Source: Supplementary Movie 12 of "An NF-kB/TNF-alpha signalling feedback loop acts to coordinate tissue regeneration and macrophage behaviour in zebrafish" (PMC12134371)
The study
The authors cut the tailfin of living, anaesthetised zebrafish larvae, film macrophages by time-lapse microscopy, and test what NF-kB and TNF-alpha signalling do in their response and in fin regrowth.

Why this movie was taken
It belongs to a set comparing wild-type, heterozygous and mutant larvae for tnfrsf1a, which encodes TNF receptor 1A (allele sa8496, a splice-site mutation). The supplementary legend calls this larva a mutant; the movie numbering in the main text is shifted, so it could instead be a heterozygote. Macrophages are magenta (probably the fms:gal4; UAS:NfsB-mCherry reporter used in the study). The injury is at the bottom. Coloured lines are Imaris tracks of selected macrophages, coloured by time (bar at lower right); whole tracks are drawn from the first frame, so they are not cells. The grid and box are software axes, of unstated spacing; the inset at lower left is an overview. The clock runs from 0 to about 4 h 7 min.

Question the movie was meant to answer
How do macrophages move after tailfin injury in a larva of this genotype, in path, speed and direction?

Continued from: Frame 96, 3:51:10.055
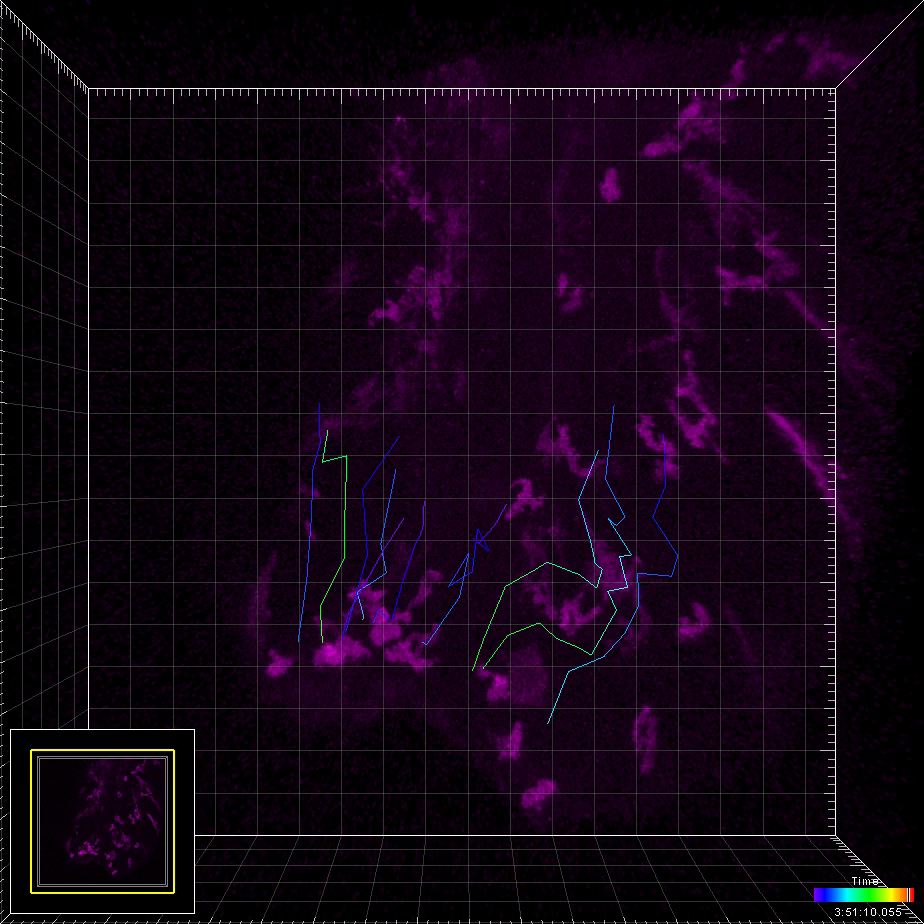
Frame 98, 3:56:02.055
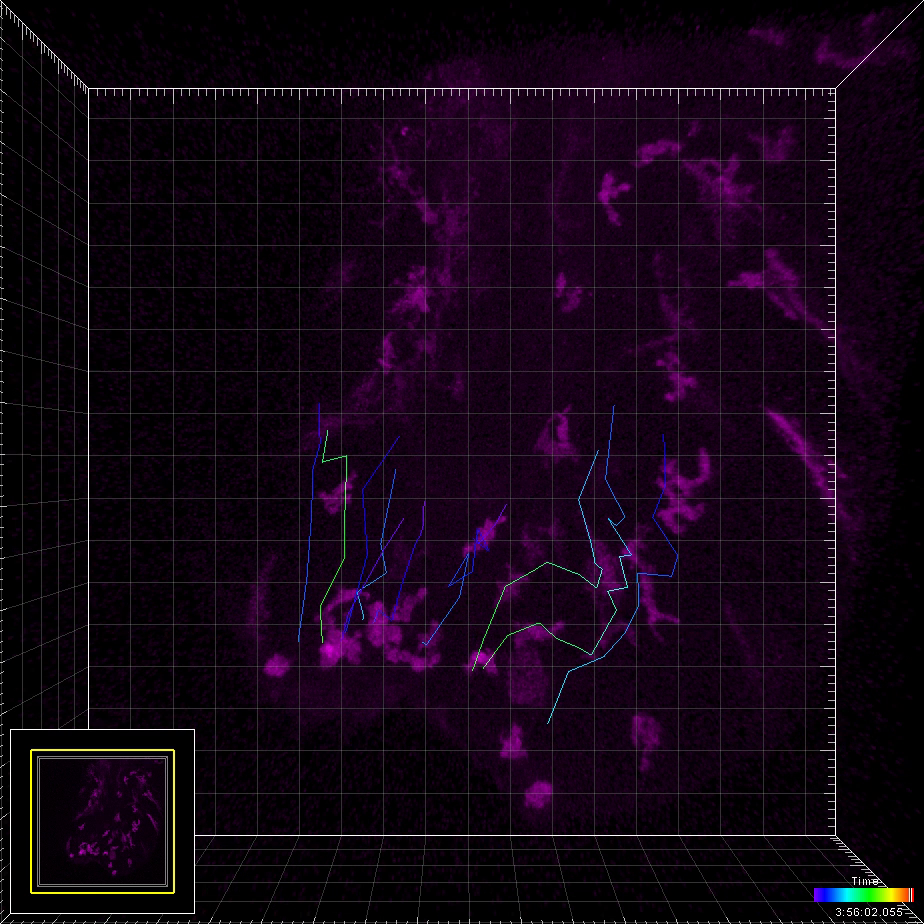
Recruitment advances along the midline again and reopens on the wound cluster's flank, while macrophages nearest the cut stay rounded or retract. The midline macrophage that had pulled free of the V-shaped cell is now about a body length closer to the wound, stretched along the central macrophage's early route. The cell behind it draws its leading arm back over the V-shaped cell. A branched macrophage newly stands behind the cluster. It probably came from weak signal near that fin margin, so supply there had only lapsed.

On the leader's flank, the open ring resolves into a branched group nearer the wound and a separate cell behind, favouring contact or overlap over fusion. A hooked macrophage nearer the margin probably shifted inward and branched.

The leader is now almost spherical, and the bright cell beside the rounded mass edges toward the midline, away from the cut. Near the trunk, the overlapping group spreads apart. These links cross one imaging step and are inferred.

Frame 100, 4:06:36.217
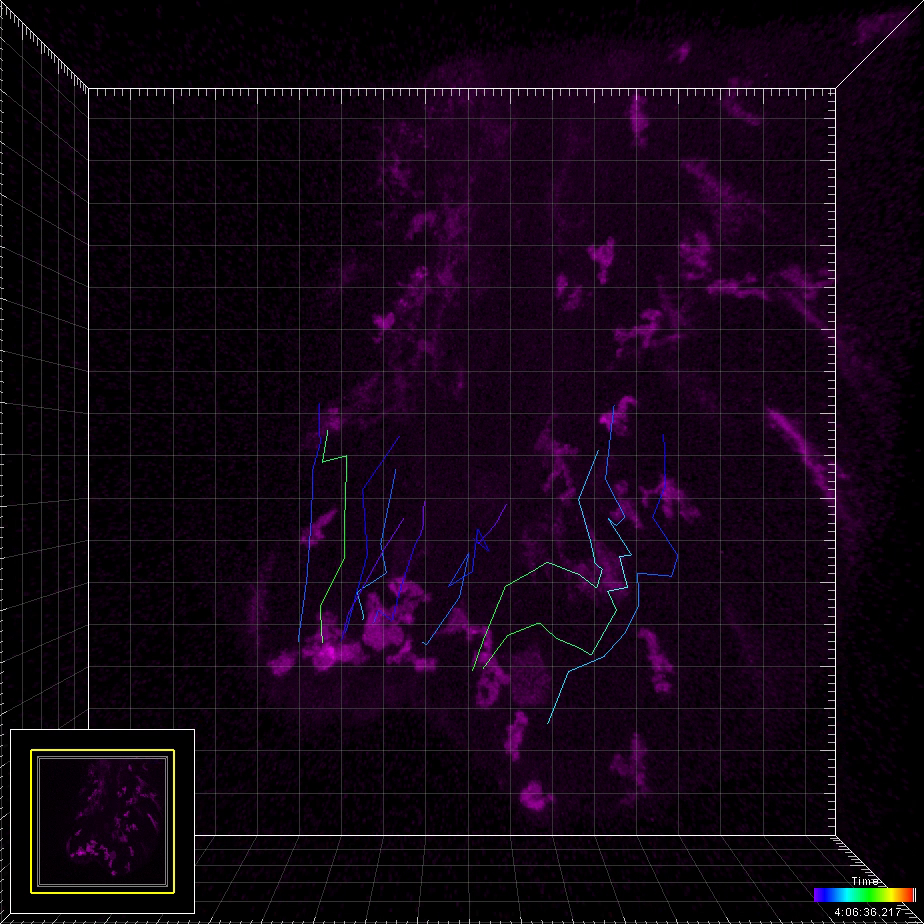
Recruitment is still under way as the recording ends, with macrophages filling the space between the wound cluster and the rounded mass. The midline macrophage has left its place, and branched signal now lies one to two body lengths nearer the injury, against the cluster's inner side; the cell above the mass has also gone and may have joined it. The bright cell beside the mass, which had drifted away from the cut, now lies closer to it as a ring around a dark centre. This could be a phagocytic vacuole or merely looped arms.

On the leader's flank, a stretched macrophage advances about a body length along the outer side, while others behind turn inward. Across the fin, the branched macrophage also descends, and another appears behind it. The cluster holds and gains about a fifth in labelled area, so it is still growing; the leader and the cell between it and the mass only reshape. Near the trunk, cells descend and spread, so supply persists. These links are inferred across the final gap.

If this is a mutant, impaired TNF receptor 1 permits four hours of bursty, often indirect homing; whether speed or directness is altered needs siblings.

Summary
Tail-fin wounding draws macrophages through the thin fin from caudal tissue. In other zebrafish work, damage signals and chemokines guide them, and some later make TNF-alpha. At clock zero few reporter-positive cells, chiefly two rounded and possibly resident ones, lie near the injury. By 0:36 midway macrophages are running toward the cut, and by 0:58-1:15 several have gathered in a cluster on one flank. On the other flank, where the stump reaches farther, macrophages take detours. One leader passes the rounded mass by 1:27, pauses, advances again by 1:57 to become the cell nearest the cut, and then stays within a body length of it for about two hours. Two followers circle the mass and settle on its midline side by 2:23. From 2:23 further macrophages descend from the caudal tissue, stretching during runs and compacting or branching during pauses. After about 3:05 some appear to cross sideways toward the cluster, probably including one of the followers, and by 3:39 another macrophage has stopped between the mass and the leader. Labelled area near the cut rises about eightfold and is still rising at 4:06. Cells slipped back by a body length or so (3:10, 3:39), but I saw no long return from the wound, so recruitment plus retention probably explains the accumulation; many later cell identities are inferred.

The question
Partly answered. Macrophages move mainly toward the wound, but in bursts with pauses, reversals and sideways turns. Net distance divided by path length is 0.85-1.0 for the six tracks on the cluster flank, 0.53 for the central track that doubles back, and 0.65-0.83 for the three on the leader's flank. Fast runs cover about two body lengths in 12 minutes, and arrivals slow sharply (1:15, 2:35). Absolute speed cannot be given without a scale, and the tracks cover selected cells and seem to stop by about 2:35. If this larva is a mutant, homing survives impaired TNF receptor 1. That fits published knockdown, which left macrophage arrival at 3 hours intact but lowered numbers from 6 hours [PMC5596562]. In the film labelled heterozygote, macrophages also gather along the cut by straight and looping paths. With uncertain genotype and one larva each, any change in speed or directness stays unresolved.

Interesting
First, macrophages follow straighter paths on the cluster flank than on the leader's. Wound shape, tissue corridors, uneven cues or the rounded mass in the way could cause this. I am fairly sure of the difference for these few tracks, but not of its cause. Comparing straightness by flank across many larvae, with the cut edge and matrix imaged, would test it.

Second, some reporter-positive cells, including the fixed spindle, both V-shaped cells, the fan-shaped cell near the trunk and the paler rounded mass, keep their places for four hours while macrophages pass over them; the spindle only drifts about half a body length outward, probably with the tissue. They could be xanthophores, which fms reporters also label [PMC4596833], or resident macrophages. Immobility is clear, identity is not. Co-labelling with mpeg1 and a xanthophore marker would separate them.

Third, late macrophages seem to turn sideways toward the gathered cells (3:05-3:51), one probably leaving the rounded mass to do so. Gathered macrophages might attract others, or the wound gradient might run sideways. Confidence is low to moderate because identities were inferred. Faster imaging with photoconverted cells, then laser ablation of the cluster, would show whether incoming cells change course.

